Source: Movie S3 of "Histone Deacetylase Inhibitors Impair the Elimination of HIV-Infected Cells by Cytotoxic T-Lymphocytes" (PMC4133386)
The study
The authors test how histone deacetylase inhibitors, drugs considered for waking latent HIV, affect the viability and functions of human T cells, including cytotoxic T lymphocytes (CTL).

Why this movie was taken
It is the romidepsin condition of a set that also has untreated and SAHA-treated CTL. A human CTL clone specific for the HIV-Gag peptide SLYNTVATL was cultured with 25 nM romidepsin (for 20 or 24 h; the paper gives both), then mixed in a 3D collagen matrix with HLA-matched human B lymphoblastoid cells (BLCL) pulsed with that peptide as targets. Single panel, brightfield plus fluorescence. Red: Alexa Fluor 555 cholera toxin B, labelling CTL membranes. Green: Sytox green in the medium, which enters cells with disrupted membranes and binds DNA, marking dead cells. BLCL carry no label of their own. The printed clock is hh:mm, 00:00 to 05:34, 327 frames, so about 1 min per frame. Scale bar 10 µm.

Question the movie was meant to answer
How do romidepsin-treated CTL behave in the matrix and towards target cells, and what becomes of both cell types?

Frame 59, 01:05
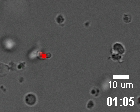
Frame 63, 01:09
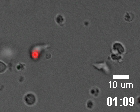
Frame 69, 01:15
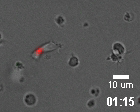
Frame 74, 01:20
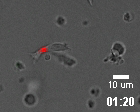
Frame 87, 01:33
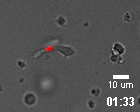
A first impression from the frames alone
A romidepsin-treated CTL stays coupled for about 100 min to a cell that crawls away, stretching to nearly 50 µm without visible death. Seen: label and unlabelled body move as one outline from 01:09. The outline lengthens from about 20 to nearly 50 µm by 02:01. The unlabelled front ruffles throughout and no Sytox enters. Inference: adhesion is strong, but the stop signal or lethal hit is weak or absent. Known: the earlier notes cite tethers in untreated HIV-specific CTL (PMC3923750), so a tether alone is not a drug effect. The duration combined with no kill is unusual against the values cited there. The partner's identity is inferred because targets carry no label.

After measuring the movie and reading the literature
Target cell drags drug-treated killer cell, then leaves
In one recorded event, a killer T cell treated with the drug romidepsin held on to a crawling cell for about 80 minutes and was stretched and towed 45 micrometres through the gel without visibly killing it, an event the authors themselves show and time in their paper.

Partner identity, calcium or granule signalling, and the frequency of such events in untreated CTL cannot be tested with these files. What follows describes one event.

A CTL that meets a target normally stops and kills it. Here a romidepsin-treated CTL meets an unlabelled crawling cell at 01:03 and is stretched and towed. The cell arrives as a separate body, and by about 01:09 the two move as one outline. The outline lengthens to about 50 µm at 02:00. At 02:12 the left anchoring process lets go and the pair shortens to about 23 µm. The label is displaced 45 µm. Sytox over the pair stays at background, although during the contact only one dead cell in the field is clearly positive and weak uptake could be missed.

The first reader's 100 minutes is too long. Between 02:15 and 02:19 the unlabelled body beside the label shrinks away, and from 02:19 a ruffling cell grows out from the far rim of the stationary rounded cell. Contact lasted about 80 minutes. Separate bodies before and after argue against one elongated cell. That the emerging cell is the partner is inferred. It keeps changing shape, without Sytox, to 05:34.

The best explanation is a failed tether: adhesion holds, no killing is seen, and the target pulls free. Why killing does not follow is untested. Lack of Sytox during the contact is weak evidence, since an untreated CTL's target in Movie S1 becomes positive only about 67-79 minutes after contact.

One SAHA-treated CTL shows the same stretching with two successive partners. Neither of two untreated CTL is dragged, but one lies along a stretched outline touching dead cells, so shape alone does not separate the conditions. One field per condition gives no frequency.

The source paper reports the event fully. It says the target pulls the CTL along and then escapes, gives 1:03 to 2:26 for the engagement, and shows four stills in Fig 8A. PMC3923750 had already described failed tethers in untreated HIV-specific CTL, with escape after about 12 minutes and weak or absent calcium signals. Its targets were CD4 T cells, not BLCL, so the longer contact here cannot be credited to the drug. All that is left as new is a length and a distance from one event. The label sits between the two bodies in both stretched CTL, which would fit towing by the cell's rear, but the compact patch cannot test it. The finding is sound in outline, already published, and of low interest.

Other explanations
(1) One elongated CTL (about 4%). For: the label sits at about 0.4 of the length with processes on both sides. Against: separate bodies before and after.
(2) The partner is an unlabelled or bleached CTL or another non-target cell (about 10%). For: targets carry no dye. Against: the label holds during the event, and the authors mark the partner as the target in Fig 8A.
(3) The target was killed without permeabilisation (about 5-10%). For: PMC3923750 says successful tethers usually end this way, at about 80 min. Against: the presumed partner still extends processes to 05:34.
(4) Tow by the label-rich rear (uropod), with the CTL pulling the other way; a refinement, not an opposing rival. For: label at the rear of migrating CTL and between the two bodies in the romidepsin CTL and the SAHA CTL (2 of 2 stretched CTL). Against: the label is a compact patch that does not trace the cell boundary, so it cannot be resolved.
(5) Repeated frames: excluded for 50-180.

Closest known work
PMC4133386 (source; opened by passages): the same event, same times, same interpretation.
PMC3923750 (nearest other paper; opened by passages): untreated HIV-specific CTL with CD4 T-cell targets in 3D collagen. Defines failed tethers (target migrates on, pulling long cytoplasmic tails, then escapes; about 12 min), successful tethers (killing at about 80 min on average), escape by about 50% of targets, and weak or absent calcium signals in escapes. Same: adhesion, stretching, escape, no kill. Differs: there the CTL arrests, here it is towed; here contact lasts about 80 min, targets are BLCL and the CTL is drug-treated. Left as new after both: only the 50 µm length and 45 µm tow distance of one event, which are measurements and not a new finding.
PMC5775504 (abstract only): durable T-cell contacts without a stable synapse.
PMC4986965 and PMC7100631 (abstracts only): HDAC inhibitors and NK or T-cell function.

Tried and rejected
Automatic segmentation of length (merged neighbours). Tracing the CTL boundary from dim label (only a compact patch above background). Texture count for the handover (ambiguous; replaced by frame-by-frame view). My first draft gave 75-80 min for the untreated Sytox rise from a noisy local maximum; the percentile test and the images give about 67-79 min. My first draft called the untreated pair a clean contrast; one of two untreated CTL lies along a stretched outline, so this was narrowed. Uropod tow as main explanation (unresolvable). Killing of the rounded cell by the parked CTL: that cell has debris from about 00:38-00:43, before the CTL arrives, and breaks up near 05:28 without Sytox as the CTL rounds up. One uropod search returned only cholera-toxin papers.

